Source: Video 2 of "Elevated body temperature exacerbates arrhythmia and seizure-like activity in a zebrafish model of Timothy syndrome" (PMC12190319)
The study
The authors made zebrafish with a G419R change in cacna1c, which encodes the pore-forming subunit of the L-type calcium channel CaV1.2. It matches the human Timothy syndrome 2 mutation G406R. They compare heart, brain and behaviour in wild-type, heterozygous and homozygous larvae.

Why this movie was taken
To record contractions of each heart chamber separately. Larvae were anaesthetised with tricaine and filmed under a microscope with a high-speed camera at 100 frames per second; the video is slowed to half speed. The image is greyscale, with no fluorescent marker described. The blue box marks the atrium and the orange box the ventricle. Part A is wild-type and part B is homozygous mutant; nothing in the frames seen says which this file is. The exact age is not stated for the video (the related text and figure concern 3 and 5 days post-fertilisation). No clock or scale bar is visible.

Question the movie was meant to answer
How often does each chamber contract, and how do the rhythms of atrium and ventricle compare?

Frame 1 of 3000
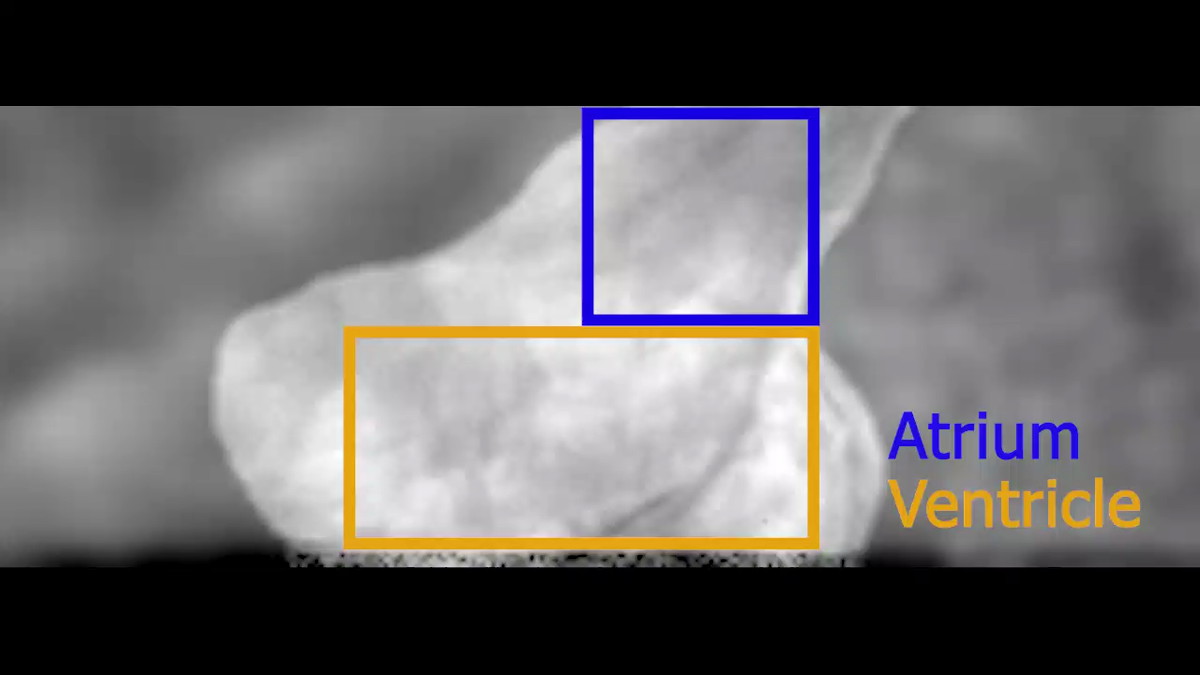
The larval zebrafish heart is a two-chambered pump. Blood enters the atrium, crosses the atrioventricular canal and is expelled by the ventricle. In a normal larva, pacemaker cells at the venous inflow start each beat. Excitation then spreads through the atrium, slows at the canal and reaches the ventricle, so each atrial contraction is followed by one ventricular contraction. CaV1.2 carries the calcium current that sustains the cardiomyocyte action potential and triggers contraction. In other work, Timothy mutations impair this channel's inactivation, prolong repolarisation and often bring atrioventricular block (PMC9745330). If the ventricle is still refractory when the next atrial impulse arrives, it can miss that beat, as in the 2:1 block seen in patients. Counting beats in each chamber tests whether G419R disturbs this coupling.

Here the atrium narrows away from the ventricle, and the two meet where their marked areas adjoin, so the canal should lie there. The dark curved line crossing the ventricular area is probably a chamber wall or overlying tissue. The sharp pale outline around the heart looks partly added by image processing, so it should not be read as myocardium or pericardial sac. One still cannot show whether either chamber is filling or contracting, nor reveal the genotype. Tricaine, which blocks sodium channels, can itself slow the heart, so absolute rates need caution.

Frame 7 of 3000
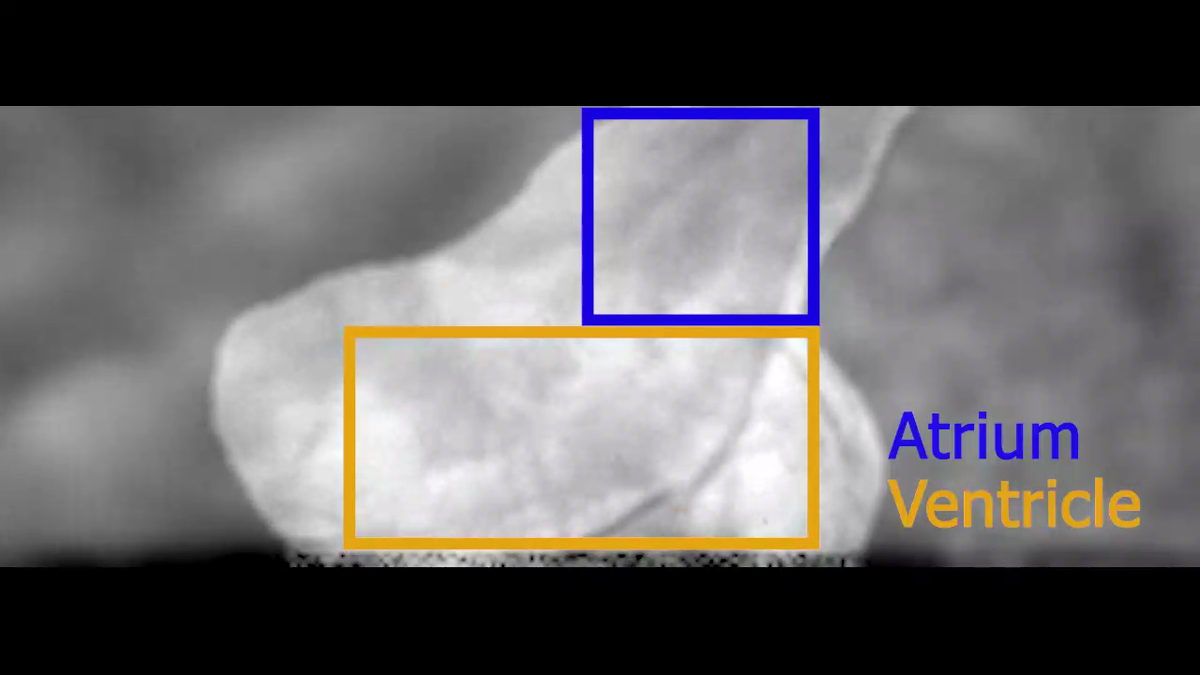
The ventricle has probably just begun to eject while the atrium refills. Over these six frames, about 60 ms of real time if each is one camera frame, the ventricular region becomes paler overall as its mottled grey patches thin and rearrange. The atrium darkens slightly at the same time, and its grey, streaky texture extends further toward the ventricle. Blood absorbs light, so blood leaving one chamber and entering the other would give this opposite change; myocardium shortening through the light path could add to it, and with no label the two cannot be separated here.

The dark curved line on the ventricle's far side barely shifts, so it does not show a clear wall stroke. The still outer outline tells nothing about the heart, because it is probably partly a border added when the heart area was brightened.

This is only a fraction of a beat. The direction of change suggests early ventricular systole during atrial filling, but the interval is too short to judge atrioventricular coupling.

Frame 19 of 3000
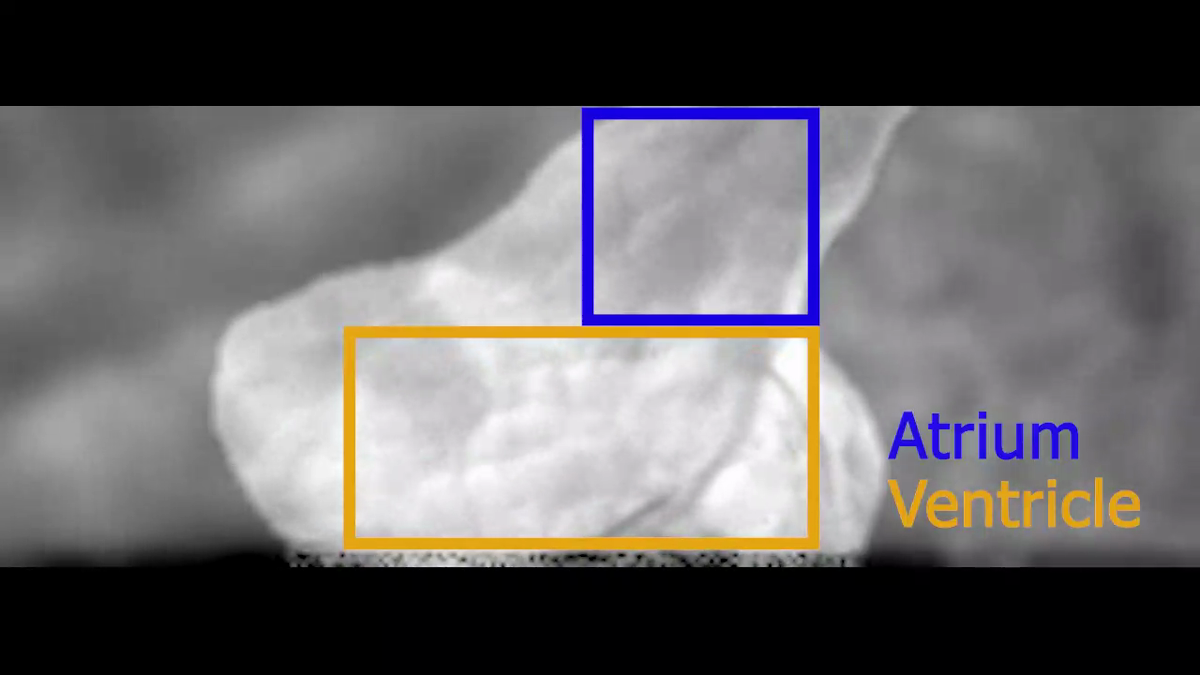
The two chambers now change in opposite directions, as expected if the ventricle is emptying while the atrium fills, though this is only a tentative reading. Over about 120 ms, if each frame is one camera frame, the broad grey patch in the mid-ventricle breaks up and gives way to paler, folded-looking texture. A grey patch then sharpens on the side of the ventricular region away from the dark curved line. Meanwhile the atrium becomes darker, most clearly by the end.

Blood absorbs light, so less of it in the ventricle and more in the atrium would give this pattern. Shortening, thickening myocardium could also create the folds, and the new grey patch could be displaced blood or tissue shifting in the light path.

The dark curved line moves little, so it does not trace an obvious contraction stroke and may not be the contracting wall. At typical larval heart rates this is only part of one cycle, so coupling remains untested.

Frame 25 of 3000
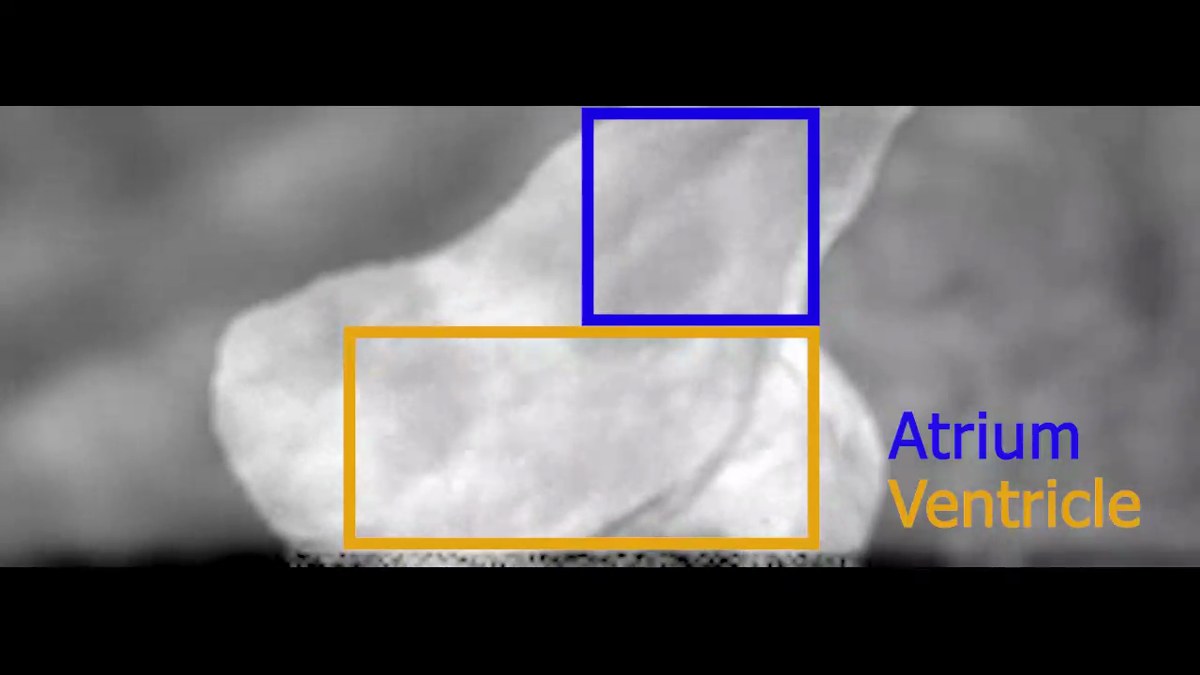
The ventricle now seems to be refilling as the atrium empties, reversing the exchange suggested in the last interval. Over about 60 ms, if each frame is one camera frame, the ventricle's pale, folded texture smooths into a more even grey, and the distinct grey patch on its side away from the curved line blends into it. The atrium lightens at the same time. Blood spreading through a relaxing ventricle as the atrium pushes it across the canal would explain both changes, and stretching myocardium would also smooth the folds.

The dark curved line bows slightly outward, away from the ventricular interior. This modestly favours a ventricular wall being pushed out by filling, so my earlier doubt about it was probably too strong, though the shift is small.

This reciprocal swing fits atrial systole during ventricular diastole, but valve and blood flow are not resolved. One such exchange cannot distinguish 1:1 conduction from intermittent block; that needs successive atrial beats, each checked for a ventricular response.

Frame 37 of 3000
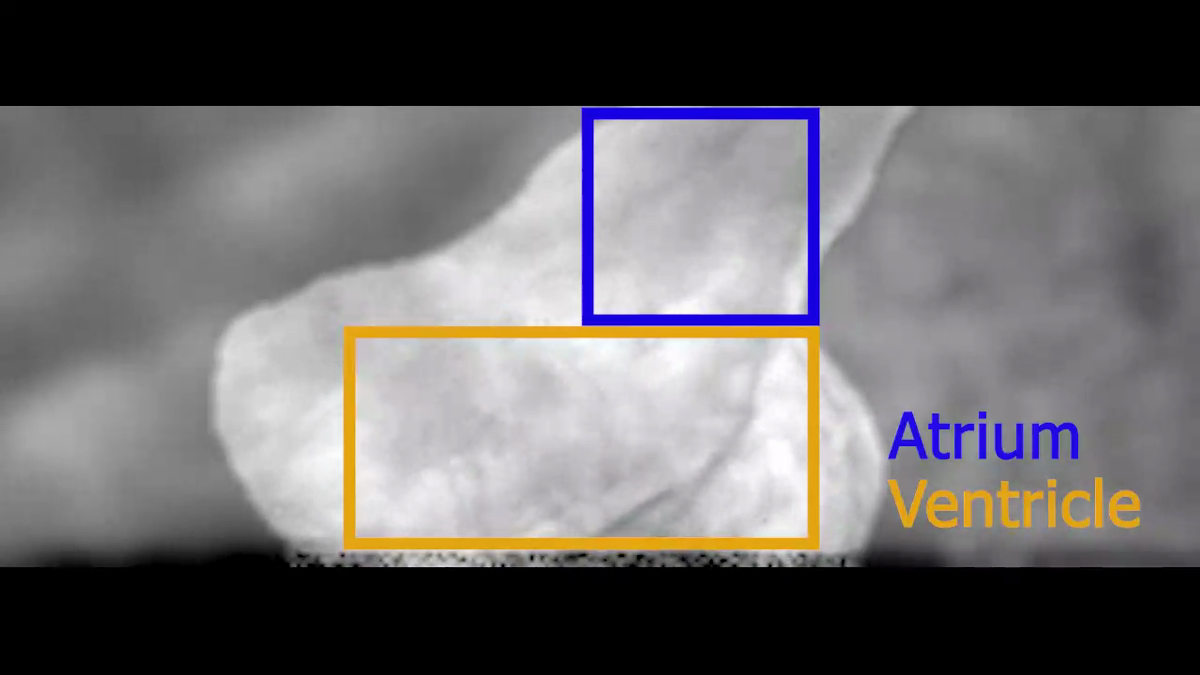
The atrium finishes emptying and the ventricle becomes full, which continues the exchange rather than starting a new ventricular stroke. Within about 40-50 ms, if each frame is one camera frame, the atrium reaches its palest, and the body of the ventricle darkens from the even grey of its first filling to a deeper, patchy grey. Blood driven across the canal by atrial contraction explains both changes.

The ventricle's atrium-facing side turns pale at the same time as the canal end of the atrium. Blood that had gathered at the canal has probably moved on into the ventricular body, although myocardium shifting out of the light path could look similar. The patchiness may be blood settling unevenly among folds of the inner wall.

By the end the far part of the atrium is already grey again, while its canal end stays pale and the ventricle stays dark. The atrium has therefore probably begun to relax and refill before the ventricle contracts. No ventricular stroke follows within this interval, so it cannot yet be scored as a conducted or missed beat.

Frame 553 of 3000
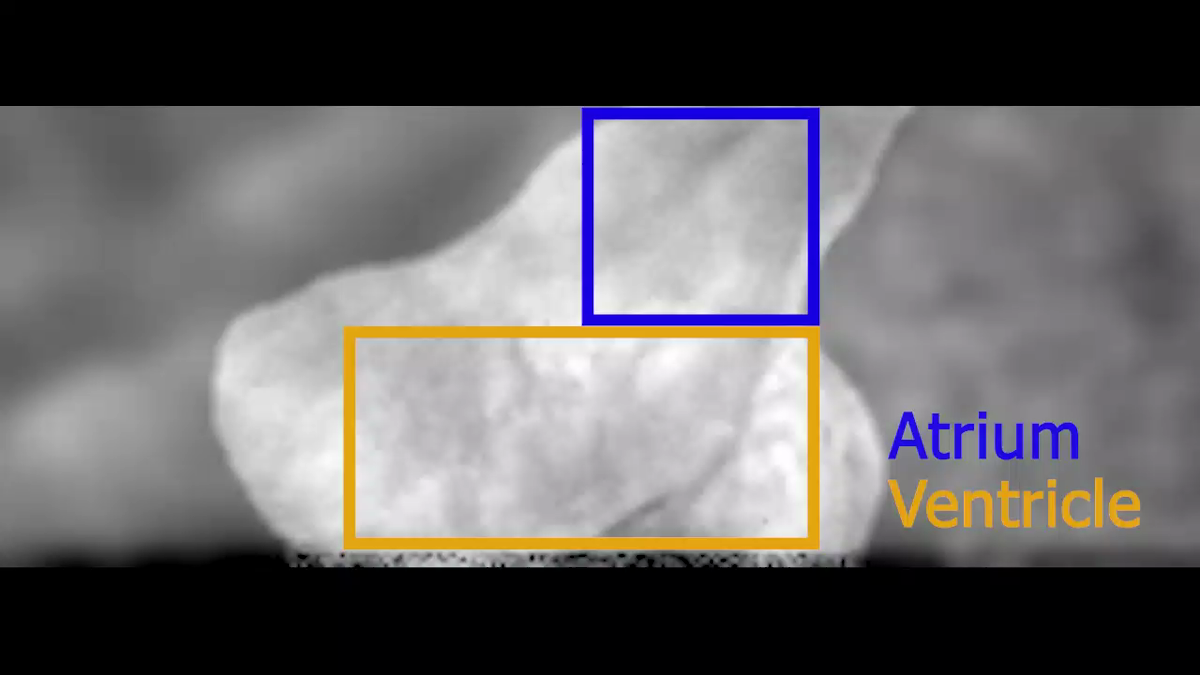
The heart beats rhythmically, and over these five seconds, if each frame is one camera frame, each of about 15 atrial emptyings is followed by one ventricular emptying. In the cycle ending here the ventricle starts grey, clears over about 50-100 ms while the atrium is already grey, and stays pale for nearly 200 ms. The atrium then pales quickly as the ventricle turns grey again. Loss and return of absorbing blood explain this best, with folding myocardium adding texture: ventricular systole during atrial filling, then atrial systole filling the ventricle.

The regular alternation supports the reciprocal reading of the first beat. A patchy grey ventricle with a pale zone facing the atrium recurs as the atrium reaches its palest, so it marks a ventricle that has just been filled.

The cycle averages about 0.35 s, or 173 beats per minute in both chambers. No beat is dropped up to this point, so the heart is conducting 1:1 here. That is the normal pattern, but it does not by itself identify the genotype.

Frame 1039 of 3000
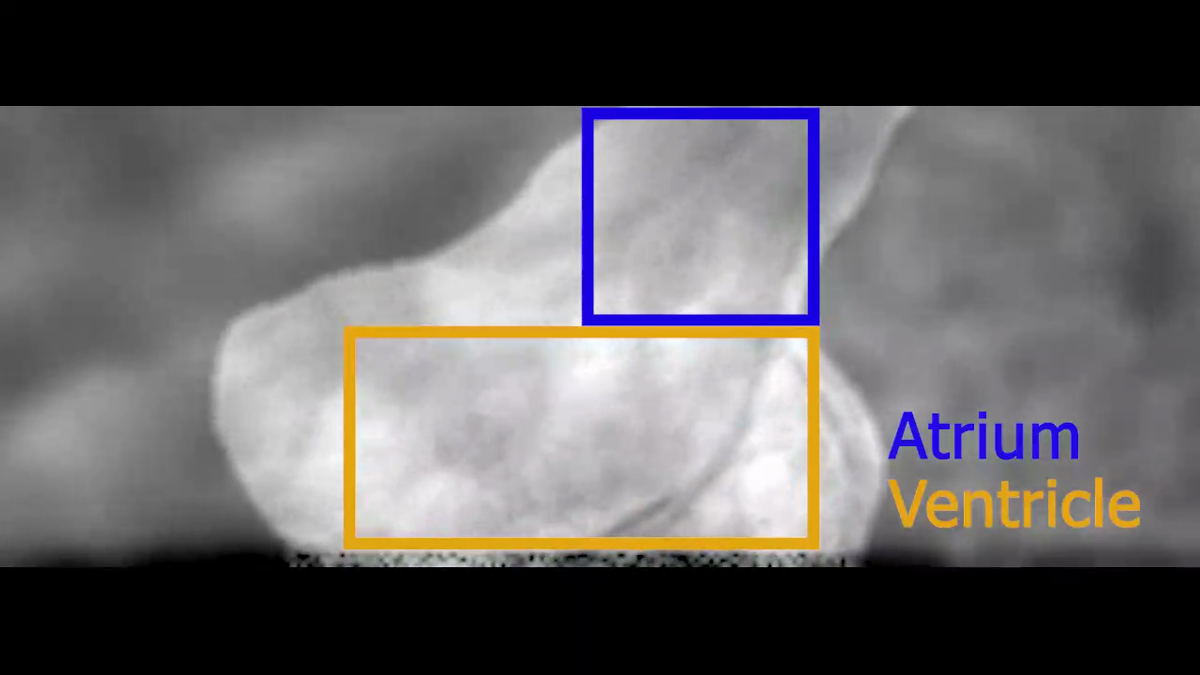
About five seconds later, if each frame is one camera frame, the heart still pairs one atrial beat with one ventricular beat, and did so through all 14 or so beats since the last check. The ventricle clears and stays pale and folded while the atrium holds its grey. The atrium then pales within about 50 ms, and the ventricle turns smoothly grey, then mottled, as expected if atrial contraction fills it. By the end, the atrium is darkening again while the ventricle remains grey.

The atrium begins to refill about 50 ms before the ventricle empties. The more telling interval runs from the atrium's emptying to the ventricle's, about 150 ms, and it is nearly the same from beat to beat. That fits slow conduction through the atrioventricular canal, a delay present in zebrafish from 36 hours of development in other work (PMC8558220), although no electrical signal is recorded and the time for muscle to contract is included.

The cycle averages about 0.34-0.35 s, near 174 beats per minute, so the rate has not measurably changed. With no ventricular beat missing, neither sustained 2:1 block nor occasional dropped beats occur in this stretch. Genotype stays open.

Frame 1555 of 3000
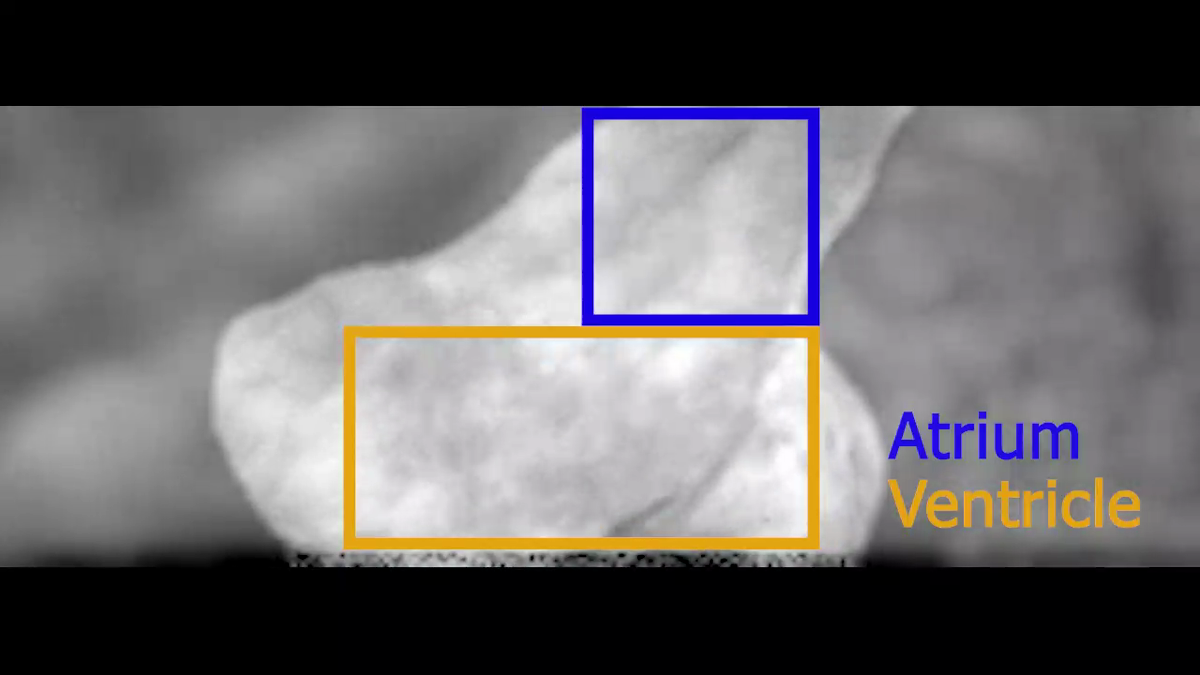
The heart still follows each atrial emptying with one ventricular emptying, through about 15 more beats over the last five seconds if each frame is one camera frame. The ventricle is grey and blood-filled while the atrium darkens, clears some 50-90 ms later, stays pale for nearly 200 ms, then turns grey again as the atrium pales. Just before this refilling, a grey patch appears in the ventricular area directly next to the atrium, while the canal end of the atrium is at its darkest. It is probably blood gathering at the canal as atrial contraction begins, either starting to cross or still in the atrial end.

The ventricle again clears about 150 ms after the atrium does, a stable atrioventricular delay. The cycle averages 0.35 s, near 172 beats per minute. Impaired CaV1.2 inactivation could prolong ventricular contraction, but the pale phase has kept the same length since the first beats. No ventricular beat has been missed so far, which argues against any 2:1 or intermittent block; the genotype is still not shown.

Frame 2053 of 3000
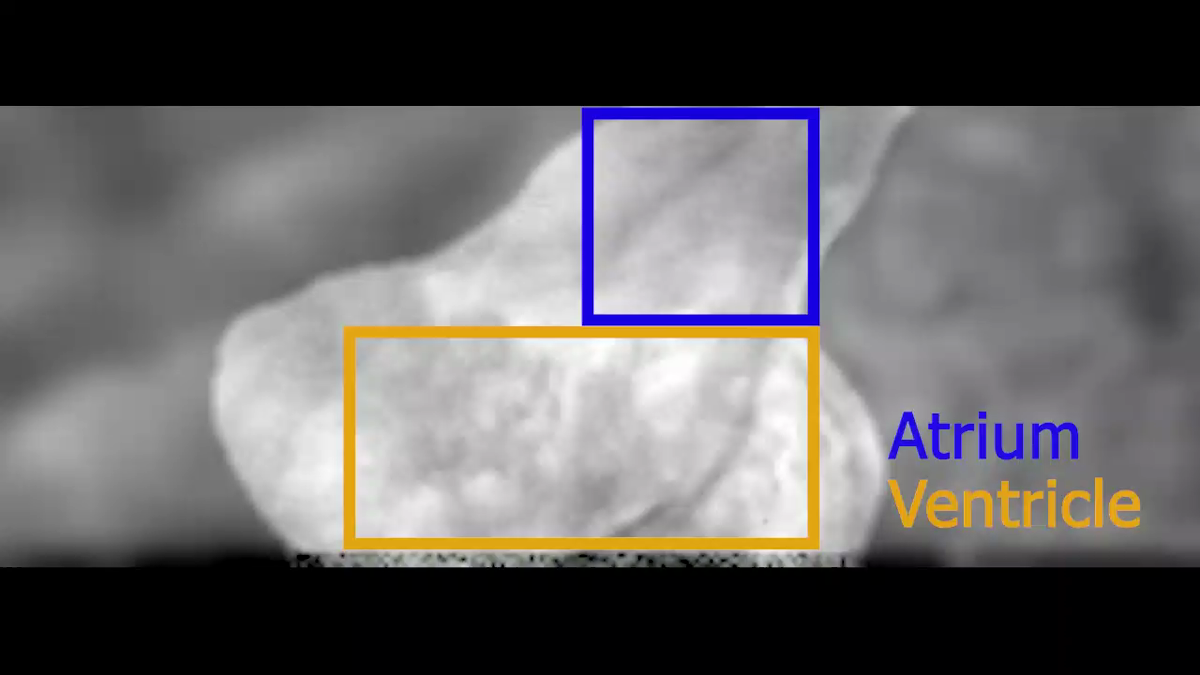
The heart keeps its one-to-one alternation through another 14 or so beats. The blood-filled ventricle clears over roughly 50-90 ms while the atrium holds its grey, stays pale and folded for about 190 ms, then darkens as the atrium pales. A grey patch again appears first in the part of the ventricular area facing the atrium, as expected if atrial contraction drives blood toward and through the canal.

By the end, grey has returned to the part of the atrium farthest from the ventricle while its canal end is still pale and the ventricle is still full. The emptying runs in the same order: the far and middle parts of the atrium pale about 30 ms before the canal end. Contraction therefore probably sweeps from the venous end to the canal, as excitation does in other zebrafish work (PMC8558220), and refilling follows in its wake.

The cycle averages 0.35 s, near 171 beats per minute if each frame is one camera frame, and the ventricle's pale phase is no longer than before. No beat has been dropped, so the coupling is stable, while genotype remains unknown.

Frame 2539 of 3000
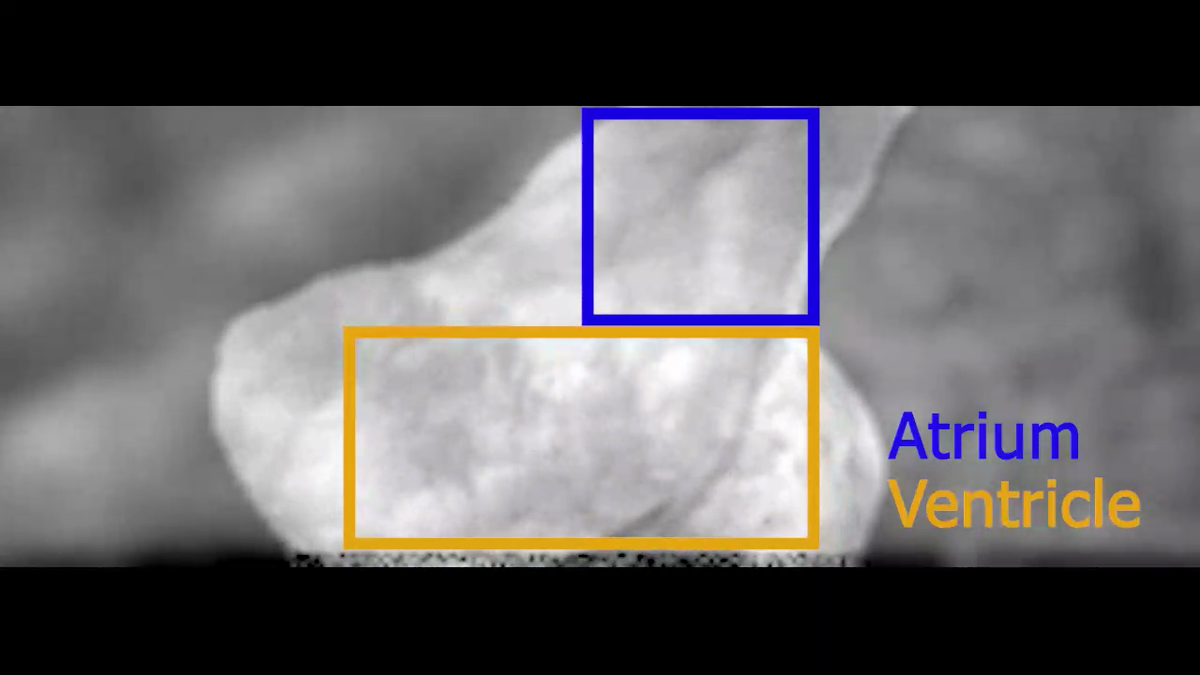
The heart still couples one atrial emptying to one ventricular emptying, with about 14 paired beats since the last check, and the atrium visibly starts to refill first. Its far end darkens while the ventricle is still evenly grey. Only over the next 50-90 ms does the ventricle clear into pale folds, which supports the earlier idea of refilling from the venous end followed by a delayed ventricular stroke.

The ventricle stays pale for about 200 ms. Near the end of that phase its folds smooth and grey appears beside the canal while the atrium is still dark; within about 50-100 ms the atrium has paled and the ventricle is mottled and full. The body of the ventricle stays pale until the atrium empties, so little filling is visible before atrial contraction. In other work on zebrafish embryos, ventricular suction also contributes to filling (PMC2773122); here the atrial stroke appears to dominate.

The cycle averages just over 0.35 s, near 170 beats per minute if each frame is one camera frame. Nothing suggests prolonged ventricular contraction, and no ventricular beat is missed. Genotype remains unresolved.

